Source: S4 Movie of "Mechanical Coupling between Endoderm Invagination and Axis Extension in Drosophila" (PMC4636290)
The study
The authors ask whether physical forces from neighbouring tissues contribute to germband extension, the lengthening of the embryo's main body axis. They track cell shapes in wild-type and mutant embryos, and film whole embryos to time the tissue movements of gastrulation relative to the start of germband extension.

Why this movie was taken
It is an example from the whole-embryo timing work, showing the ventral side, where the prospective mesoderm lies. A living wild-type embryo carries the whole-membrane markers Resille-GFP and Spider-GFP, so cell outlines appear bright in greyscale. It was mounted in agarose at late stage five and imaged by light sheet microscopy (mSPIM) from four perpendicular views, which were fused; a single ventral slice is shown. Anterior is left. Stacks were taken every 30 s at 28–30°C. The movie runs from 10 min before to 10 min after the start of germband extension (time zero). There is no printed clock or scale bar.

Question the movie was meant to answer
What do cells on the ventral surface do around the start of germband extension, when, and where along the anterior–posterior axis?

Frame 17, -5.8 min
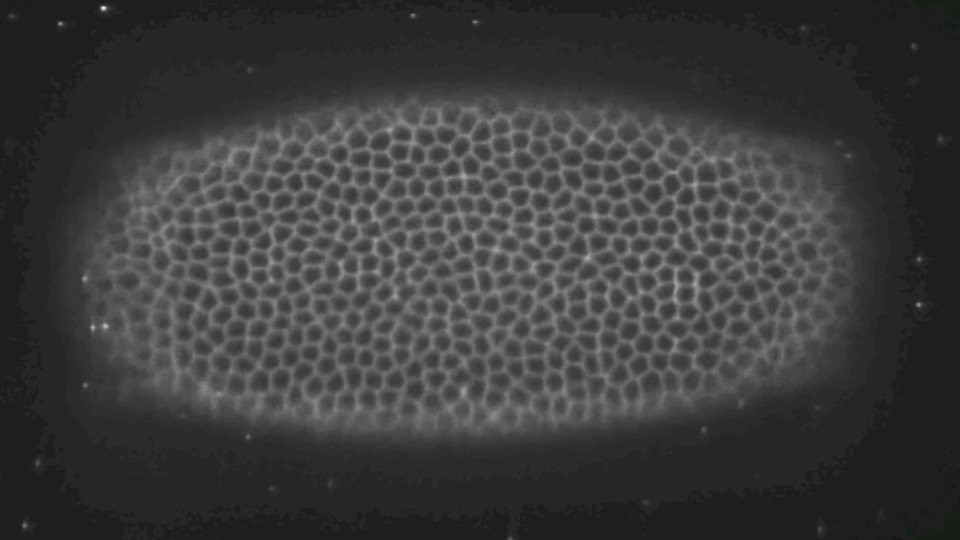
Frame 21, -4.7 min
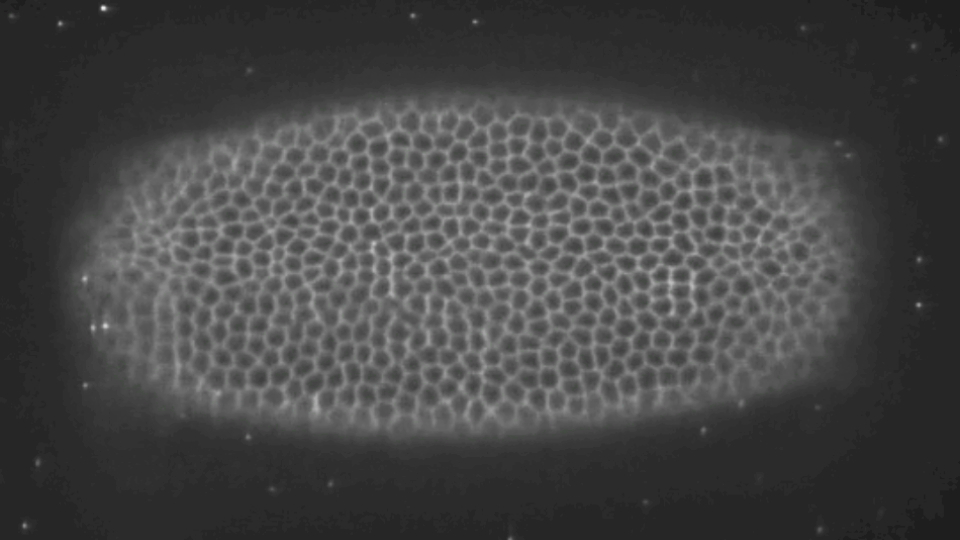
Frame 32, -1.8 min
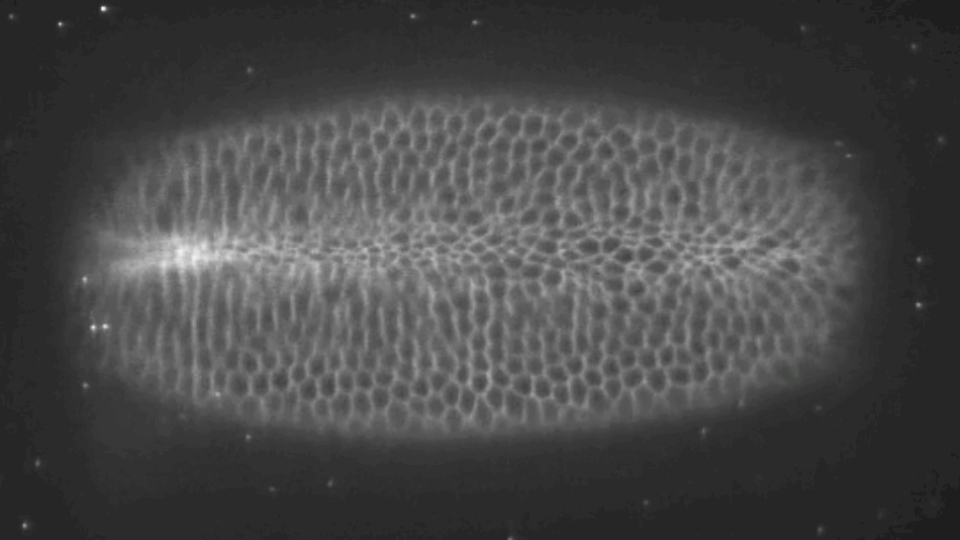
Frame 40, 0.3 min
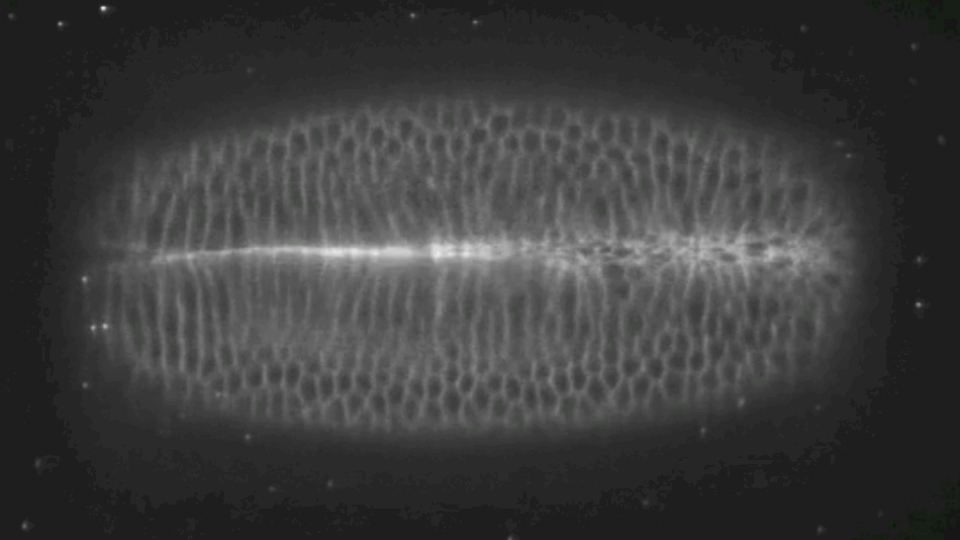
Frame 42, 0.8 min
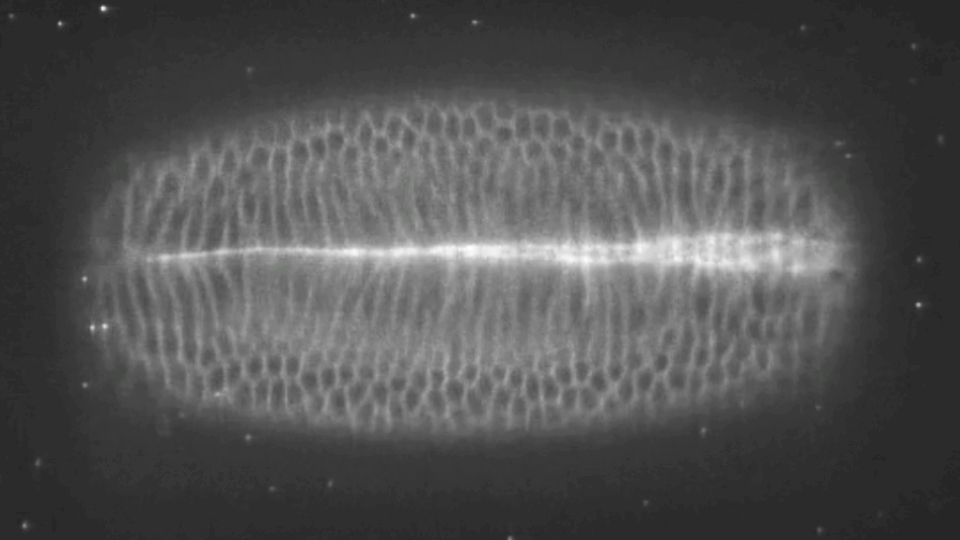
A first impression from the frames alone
The mesoderm squeezes the future germband along its axis before time zero, and the first burst of lengthening roughly undoes that squeeze. Seen: both ends move toward the trunk from about -5 min, the surface shortens by several percent, and movement reverses between -0.8 and 0.3 min as the anterior half of the mesoderm leaves the surface. By about 2 min many ectodermal cells are back near their starting axial position. Known: the contracting ventral sheet can pull the polar caps inward. Inference: part of what is scored as early germband extension may be elastic release rather than active elongation. Posterior endoderm pull starting at the same time could give the same reversal.

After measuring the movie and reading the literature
Belly tissue shortens, then recovers, before lengthening
In one fly embryo the tissue beside the forming belly furrow shortens by about 10% along the head-tail axis in the five minutes before "extension" starts, and about the first three minutes of measured lengthening only bring it back to its starting length; why it recovers was not tested.

First, what could not be tested. No movie here shows a mutant before time zero, the ventral strip was not cut, and only one ventral embryo was measured, with a lateral movie that may be the same embryo. The cause of the shortening and of its recovery is inferred.

What is seen is clear. Beads do not move, and 41 distinct stacks remain after removing repeats. Cells are nearly still until about -6 min. Then the anterior moves backward and the posterior forward, and both turn around between about -0.6 and 0 min. Lateral lanes lose about 10% of their length by -0.5 min, stand at 97% at +2 and recover by +3 min, in 4 of 4 lanes. Segmentation shows cells narrowing along the axis by 10-12% and widening again. Along the curved surface of the lateral movie, the ventral trunk shortens about 9% by -2 min, and the authors' two markers approach by about 6%.

The observation is partly printed: the S3 legend says that two marked cells approach and then separate, which defines onset. Coincidence of reversal with zero is thus built in.

Mesoderm constriction is the likely main cause of the shortening. A published model predicts compression along the axis beside the furrow, with polar caps drawn in. But dorsal cells contract too, and earlier, and ventral cell areas do not fall, as simple compression would require; stretching toward the midline may narrow the cells instead.

The recovery is undecided. In the ventral movie 6 of 6 anterior and middle bins turn before 6 of 6 posterior bins (both sides counted), which argues against endoderm pull alone, although the earliest values lie within noise. Three measurements oppose the release reading. The lateral movie turns posterior first, as its posterior cap begins to shrink. In the ventral movie strain reverses before the midline flash peaks in 6 of 6 bins, so it does not wait for local closure. And between 0 and 2 min tissue slides quickly through a fixed slice, which could inflate the rebound. Two published results also oppose it: the paper's apical cell-shape rates show no burst at 0-2.5 min, and twist embryos extend faster than wild type, so release is not needed for extension. After about 2.5 min, sustained posterior extension fits the endoderm pull the paper proposes.

Verdict: confirmed and partly printed shortening; mesoderm cause plausible (0.65); recovery by release possible (0.35); elasticity untested (0.2). Tracking curved apical surfaces from -10 min in several wild-type and twist embryos would decide.

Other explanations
1. Endoderm pull causes the reversal. For: in S3 the posterior cap stretches to 1.11 at -2 min then shrinks, exactly when the posterior ventral trunk turns first; Fig 4B puts endoderm constriction at -3.5 to -1.5 min; posterior extension stays at 8-10%/min. Against: in S4 the posterior bins turn last. As cause of the reversal 0.4; as main driver after about 2.5 min 0.9.
2. DV stretch with passive AP narrowing, not AP compression. For: DV width rises (anterior 22.8 to 30.7 px by 0 min) while area is kept or grows; source reports DV stretch absent in twi. Against: AP width recovers after 0 min while DV width stays high; both ends move bodily inward. Share in the narrowing 0.4. This too would be caused by mesoderm.
3. Fixed-slice sampling. At 0-2 min tissue slides 5-10 px/30 s toward the midline, correlation drops to 0.84 and depth within cells changes. Could inflate the rebound and explain its absence from the paper's plots; cannot explain the earlier convergence. Share in rebound size 0.4.
4. Dorsal or whole-embryo contraction. For: dorsal length already 0.984 at -7 and 0.956 at -5 min. Against: ventral movement accelerates with furrow constriction, and dorsal shortening does not reverse then. Main cause 0.2.
5. Cephalic furrow pulling anterior cells forward after 0 min: could add to the anterior rebound, not separated here. 0.2.
6. Drift, repeated frames, flicker: excluded.

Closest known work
Nearest: PMC9187723 (opened by passages): furrow formation pulls polar caps inward, AP contraction seen and predicted, AP-parallel compressive stress beside the furrow. Same squeeze; no recovery or link to extension timing in passages read.
PMC4636290 (source, opened by passages): states the toward-then-away motion and uses it as clock.
PMC11081494 (opened by passages, text only): wild type versus twist from -15 min, zero set by AP tissue strain rate; mesoderm pull slows AP cell elongation and AP strain is higher in twist. Its S3A,B and S6C plots, which could already show the pre-zero shortening and its absence in twist, were not viewed.
PMC5843464 and PMC4846315 (opened by passages): embryo-scale flows and mechanics; no squeeze-and-recovery in passages read.
Butler 2009 and Collinet 2015 not opened.
Left as new: only the size (about 10%, recovered by +3 min) in one embryo, and a regional order that the second movie does not repeat.

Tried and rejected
Drift, duplicate frames and flicker as causes: rejected. First PIV script returned no output, replaced. First automatic lateral outline was wrong because of beads, redrawn by hand. Lateral tracks after about -1 min rejected as a test of rebound: patterns at the ventral margin change abruptly, probably because ectoderm replaces mesoderm there, and posterior-end tracks jump. Far-posterior PIV saturates at the search limit from about 2.5 min and is not used. The claim that reversal follows local closure 'in step' is withdrawn: reversal precedes the flash peak in 6 of 6 bins and S3 has the opposite order. Mutant movies not opened because their legends start at 0 min.

